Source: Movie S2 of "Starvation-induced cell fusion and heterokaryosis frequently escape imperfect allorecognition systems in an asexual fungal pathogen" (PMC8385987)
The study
The authors pair fluorescently labelled strains under starvation, where conidia and germlings can fuse through conidial anastomosis tubes (CATs), and follow the cells and nuclei by live imaging. Strains are classed as "compatible" or "incompatible" from earlier vegetative compatibility tests.

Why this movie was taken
It follows one fusion event between two strains classed as "incompatible". Strain PH expresses sGFP in the cytoplasm; strain BB expresses sGFP-tagged histone H1, a nuclear label. Both are therefore green. Calcofluor white stains chitin in cell walls and septa (shown in grey). Three panels show the same field, apparently (not labelled): left, calcofluor; middle, calcofluor plus sGFP; right, sGFP over transmitted light. Epifluorescence microscopy, 24 °C. The printed clock runs from 00:00 to 03:20, read as h:min; 21 frames fit the stated 10 min interval. No scale bar is given.

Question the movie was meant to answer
What happens over time to the cytoplasm, nuclei, walls and septa of the two partner cells and their neighbours, if anything?

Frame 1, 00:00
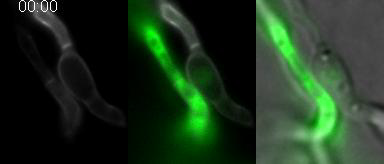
Two starving *V. dahliae* cells of different strains lie side by side. The PH hypha is filled with cytoplasmic sGFP, leaving darker pockets that are probably vacuoles, and a chitin septum crosses it. Its neighbour, presumably BB, is a swollen conidium with a germ tube at each end. A clear septum closes it off from one tube, and a fainter line may mark another at the base of the opposite tube.

In filamentous fungi, CATs home toward each other, and wall dissolution and membrane merger then join the cytoplasms. Septal pores normally let cytoplasm pass between compartments, but they can be plugged. In many species, fusion between incompatible strains triggers death of the fused compartments. The movie tests whether that happens here, and whether neighbouring cells are spared.

At this point the partners appear close or touching but not mixed: PH is bright, while the conidium holds only a weak, diffuse signal near its middle. That could be an out-of-focus H1-sGFP nucleus, autofluorescence or slight early leakage, and one frame cannot separate these. I see no definite CAT or wall opening. Both cells keep continuous walls, and PH retains its sGFP, so its membrane is probably intact. Fusion should show as PH sGFP flooding the conidium.

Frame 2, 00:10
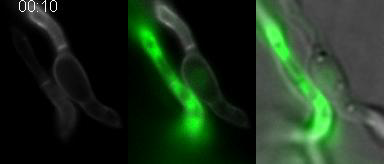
The two cells still keep separate cytoplasms. PH sGFP has not flooded the BB conidium, whose weak central glow is at most marginally clearer and stays in the same region. Free sGFP passing through an open pore would be expected to spread through the conidium within minutes, so a wide fusion opening is unlikely so far. A stable patch fits a blurred H1-sGFP nucleus better than progressive leakage, though autofluorescence remains possible.

Inside PH the cytoplasm has rearranged: the stretch just above its septum is now dimmer and patchier, while the parts beyond it stay bright. Vacuoles, which exclude sGFP, have probably enlarged or shifted there, as is common in starving hyphae that recycle their contents; a small focus change could add to this. PH keeps strong sGFP on both sides of its septum, so there is no sign that either compartment has lost its membrane. Chitin walls and septa look unchanged, with no new wall at the contact.

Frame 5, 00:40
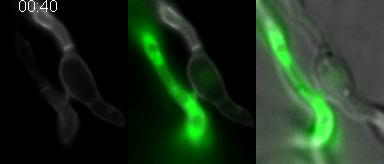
PH has probably made a short fusion peg onto the BB conidium, just beyond its own septum. A compact chitin-rich spot appears at the contact at 00:20. By 00:30 it has faded to a fainter junction, and PH now bulges toward the conidium, with sGFP-filled cytoplasm reaching into the bulge; this shape persists at 00:40. Local wall synthesis probably built the peg and sealed the contact. The spot's fading could reflect wall remodelling before a pore opens, but a focus shift could also dim it.

The cytoplasms remain separate: the conidium keeps only its weak, diffuse central glow, with no gradient spreading from the junction, so a pore that passes free sGFP is unlikely yet.

Within PH, the compartment on the far side of the septum from the peg stays dim in its middle stretch, while cytoplasm beside the peg is bright and its dark pockets shift. That fits continuing vacuole rearrangement, and both compartments still hold sGFP, with no sign of death.

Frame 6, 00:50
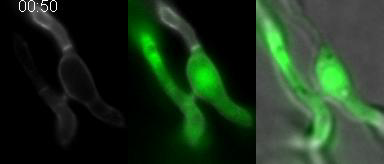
The two strains have fused despite their "incompatible" label. Between 00:40 and 00:50 a pore opened at the peg, and PH sGFP flooded the BB conidium and its near germ tube. The PH compartment carrying the peg lost about half its signal as the conidium filled, as expected when one pool of free protein is shared between two cells. The chitin outlines barely change, so the opening is probably narrow and local.

Septa set the limits of mixing. sGFP stops at the clear septum, leaving the opposite germ tube dark. PH's far compartment loses less than a tenth of its signal, even in the dimmer stretch right beside the PH septum, while its fused neighbour is diluted. Both septal pores are probably closed or restricted; in other *V. dahliae* pairings septa also held back cytoplasm for a time after fusion (PMC8139932). The near tube filled freely, so the fainter line suspected at its base is not a sealed septum.

The conidium's brightest region lies close to where the weak glow was. It could be sGFP entering a nucleus, or simply the thickest cytoplasm. Both fused cells keep their sGFP, so neither shows lysis yet.

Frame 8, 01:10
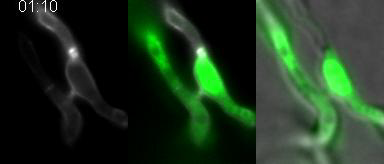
The fused BB cell has probably entered an incompatibility reaction. At 01:00 the conidium was still plump, with a distinct central glow and a dark pocket near its septum. By 01:10 its chitin outline had narrowed by about a quarter, the internal detail was lost, and its sGFP signal had become intense and nearly uniform. Its near germ tube also narrowed by about a quarter and brightened by nearly a third, so the reaction runs through the BB cytoplasm that received sGFP. Water loss with vacuole collapse would concentrate the cytoplasm this way; autofluorescence of dying contents could add to it. The nucleus may be breaking down, but the glare hides it.

The septum toward the unmixed germ tube responds first: its chitin signal rises at 01:00, before the shrinkage, and becomes a thick, bright plug by 01:10. Chitin also roughly doubles at the fusion junction between 00:50 and 01:10, rises along the conidial wall, and forms a bright spot at the far end of the near tube. In fusions of another incompatible *V. dahliae* pair, dying fused cells likewise shrank and gained chitin on their bounding septa and walls (PMC7762394). The plug probably seals off the opposite tube, which still receives no sGFP.

The PH fusion compartment does not lose a comparable amount of sGFP as the conidium brightens, so the rise reflects shrinkage more than further inflow, and exchange may already be restricted. PH keeps its shape, and its far compartment stays bright.

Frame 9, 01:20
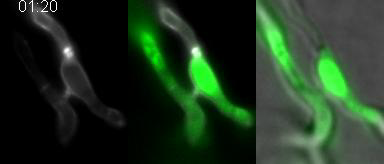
The reaction holds steady over these ten minutes. The BB conidium and its near germ tube keep the narrowed outlines and strong sGFP they reached by 01:10, so the change was an abrupt step rather than a slow decline. The contents have not drained out, so either the membrane still retains protein or the cytoplasm has coagulated in place. That makes "dying" a probable reading, not a proven one, and any nucleus remains hidden in the glare.

The plugged septum stays strongly chitin-rich, and the germ tube beyond it still has no sGFP, so this barrier is holding. At the fusion junction a smaller wedge of chitin persists at about twice its 00:50 signal. It could be closing the fusion pore, or reinforcing the wall around it. The steep sGFP difference between the conidium and the PH fusion compartment persists, which is compatible with blocked exchange, though immobilised conidial contents would look the same.

PH's fusion compartment remains dim but intact. In its far compartment the dark pockets have shifted again, suggesting that vacuoles still move and the cell is alive.

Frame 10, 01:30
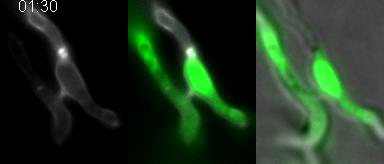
The reaction stays in the state it reached by 01:10, with no new collapse visible. The BB conidium still holds intense, uniform sGFP. Twenty minutes without draining or fading fits cytoplasm condensed or coagulated in place better than an open leak, but does not prove death.

The near germ tube keeps the narrower outline it took on with the conidium. It remains dimmer and mottled, with a fairly sharp step at its base. Its thinness accounts for some of this, but the conidial contents may also no longer mix freely with it. No chitin plug has formed at that base; instead a chitin-rich spot marks the far end of the tube.

The reinforced septum still keeps sGFP out of the opposite tube, and the chitin wedge at the fusion junction persists. Chitin at the PH septum is also rising slowly, about half as strong again as at 00:50. PH's fusion compartment stays dim and normal in shape, so exchange probably remains blocked. Beyond PH's septum, the far compartment now shows a clearer rounded dark pocket, probably a vacuole that has moved or merged, consistent with a living neighbour.

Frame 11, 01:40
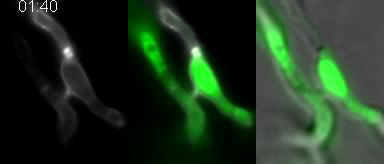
The reaction shows no clear advance in cell shape over these ten minutes; the whole group shifts slightly together, which is drift. The BB conidium has now held its intense sGFP for half an hour since collapsing. Its signal may be saturated, so the apparent uniformity cannot rule out a surviving nucleus or slow internal change.

The bright contents end in a rounded edge, with a dimmer rim between them and the PH junction. The chitin wedge lies in this rim, so thickened wall probably separates the conidial contents from the pore, whether or not the protoplast has also pulled back. That would help explain why the PH fusion compartment stays dim, though blur and glare limit this reading.

The chitin-plugged septum still keeps sGFP out of the opposite germ tube, and chitin at the PH septum continues its slow rise. In PH's far compartment the rounded dark pocket persists with a slightly altered outline, consistent with a vacuole in a living cell. PH shows no sign of spreading collapse.

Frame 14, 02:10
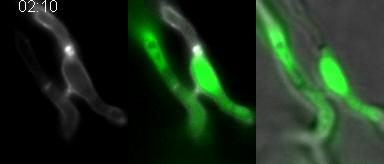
Collapse remains confined to the BB conidium and its near germ tube, while PH still keeps its shape. The conidium has now held its narrowed outline and intense sGFP for an hour, without draining, which supports a stable, condensed state over slow lysis, though saturation still hides the nucleus.

PH's far compartment keeps reorganising: its rounded dark pocket persists and looks lobed by 02:00 and 02:10, as though two vacuoles lie side by side in living cytoplasm. The fusion compartment, still dim, looks slightly more speckled at its bend, possibly from small vacuoles. It has not regained sGFP from either neighbour, so the PH septum and fusion pore probably both remain restricted.

Chitin has built up steadily at PH's own boundaries. The PH septum is about twice as bright as at 00:50, and the junction wedge about two and a half times, levelling off. Walls of PH's far compartment do not brighten with them, so focus or exposure alone is an unlikely cause; local deposition fits better. The fused PH compartment is thus being walled off at its septum although it has not shrunk. The main plug still excludes sGFP from the opposite germ tube, which shows isolation but not survival, since that tube carries no visible label.

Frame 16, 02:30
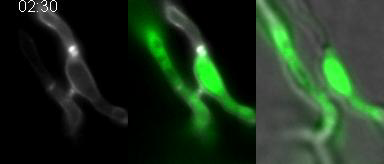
The PH fusion compartment now probably reacts too, more than an hour after the conidium. Between 02:10 and 02:20 its bend abruptly narrows, by roughly a third in transmitted light and about 5-15% in the chitin outline, and it stays narrow at 02:30. In the same step its sGFP beside the peg rises by about a fifth and calcofluor signal rises across the whole compartment. Shrinkage, brighter sGFP and more calcofluor together are what the conidium showed by 01:10, so this looks like a delayed, weaker version of that reaction in the second partner. The compartment's total sGFP rises only slightly, so contraction concentrating its contents explains more than entry from the conidium.

A local change of focus or tilt at the bend could contribute. A general focus or exposure change is unlikely, because the conidium, the opposite tube and the walls of PH's far compartment show no matching step.

PH's far compartment keeps its width, and its dark pockets rearrange again, so its vacuoles probably still move. Chitin at the PH septum, between the narrowed compartment and this neighbour, continues to strengthen. The main plug still keeps sGFP out of the opposite germ tube.

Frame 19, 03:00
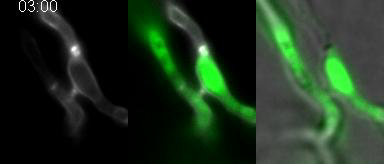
The PH fusion compartment keeps the contracted state it entered by 02:20. Over this half hour its bend stays narrower than it was at 02:10, and its calcofluor signal keeps climbing slowly, so the change was lasting rather than a brief flicker. It has not reached the conidium's extreme: its sGFP stays moderate and patchy, and falls back beside the peg toward its earlier level by 03:00. The second partner is therefore reacting more weakly, or is still at an early stage. Lasting sGFP suggests that its membrane still holds protein but does not show that the compartment is healthy.

Beyond PH's septum, the far compartment keeps its width. Its dark pockets blur and then re-form as a distinct rounded one by 03:00, so vacuoles are probably still moving in a living neighbour. The chitin-reinforced PH septum separates the two.

The BB conidium remains collapsed and intensely fluorescent nearly two hours on, without draining. Its chitin plug still excludes sGFP from the opposite germ tube, so the visible damage remains within the fused cells.

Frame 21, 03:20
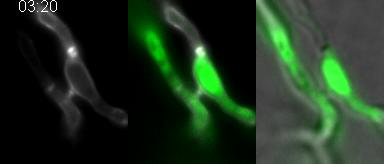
The movie ends with the reaction contained in the fused cells, strongly in BB and more weakly in PH. Since collapsing by 01:10, the conidium has neither drained nor recovered, and its near germ tube has stayed narrow. A condensed, probably dead protoplast fits best, though no viability dye confirms it.

The PH fusion compartment keeps its narrowed bend and moderate, patchy sGFP, while its calcofluor signal reaches its highest level. It is visibly affected, but nothing shows that it has died within this time. Beyond the PH septum, the far compartment keeps its outline and its dark pockets shift again, consistent with moving vacuoles in living cytoplasm.

Chitin now marks the limits of the reaction. The conidium's plug still blocks sGFP, and the PH septum and fusion junction remain more than twice as bright as at 00:50. The opposite germ tube shows no sGFP or labelled nucleus, so only its isolation is shown, not its survival. The fate of the conidium's nucleus also stays unresolved beneath the glare.

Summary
Starving *V. dahliae* cells can fuse through short anastomosis pegs that join their cytoplasms, while septa limit how far the consequences spread. From 00:00 to 00:40 the PH hypha and presumed BB conidium stayed separate, although a chitin-rich contact appeared at 00:20 and a peg-like bulge by 00:30. Between 00:40 and 00:50 they fused: PH sGFP flooded the conidium and its near germ tube while PH's fusion compartment lost about half its signal. PH's far compartment lost little even beside its septum, so that septum was probably closed or restricted. The opposite germ tube stayed dark.

The BB side reacted about 10-20 minutes later. Chitin rose at its septum by 01:00. By 01:10 the conidium and near tube had narrowed by about a quarter, the conidium's sGFP was intense, and a thick plug had formed. This state lasted to 03:20, probably as a condensed, dead protoplast. Chitin also built up at the fusion junction and, more slowly, at the PH septum. Between 02:10 and 02:20 the PH fusion compartment abruptly narrowed, with more sGFP beside the peg and more calcofluor; the narrowing lasted. PH's far compartment kept its outline and moving vacuole-like pockets.

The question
The movie answers this partly. Cytoplasmic mixing between "incompatible" strains is clear at 00:50 compared with 00:40. Shrinkage of the BB side and septal chitin reinforcement are clear from 01:00 to 01:10. Both fused partners change, but unequally: the conidium collapses, and PH's fusion compartment contracts later and less, keeping its sGFP. Neighbours beyond the septa show no collapse, but the opposite germ tube's survival is not shown. Another incompatible *V. dahliae* pairing gave the same combination in eight fusions: shrinkage limited to the fused cell, with strong chitin gain on its bounding septa (PMC7762394). By contrast, incompatible anastomosis-tube fusions in *Colletotrichum lindemuthianum* survived (PMC3271119).

Nuclear fate is unanswered, because both strains carry sGFP and glare hides any H1-sGFP nucleus. Death is probable in the conidium but unproven without a viability marker, and one pair cannot show how often this happens.

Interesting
1. The partners react about 70 minutes apart after sharing cytoplasm. PH may be more tolerant, receive less of a trigger through a closing pore, or be buffered by its size. The PH step is clear in outline and in calcofluor, though a local focus change could add to it; the cause of the delay is a guess. Reverse the strain and cell-type combinations, use two cytoplasmic colours and a viability dye, and score many fusions.

2. Chitin rises at the limits of the reacting cells: fastest at the conidium's septum, then at the fusion junction, and slowly at the PH septum, where it doubles before PH contracts. Reinforcement may protect unmixed sister cells. The local rises are certain; their function, and which cell builds them, are not. Tag chitin synthases and Woronin-body proteins, then inhibit chitin synthesis and track neighbour survival. In that other *V. dahliae* pairing, containment did not need the Woronin-body protein Hex1 (PMC7762394).

3. Diffuse calcofluor signal inside the conidium more than doubles at its collapse (01:10), and a smaller rise accompanies PH's contraction at 02:20. sGFP bleed-through is unlikely, because the sGFP flood at 00:50 left calcofluor unchanged. Thickened wall above and below the cell, or dye entry through a damaged membrane, could explain it. Test with propidium iodide and confocal sections.

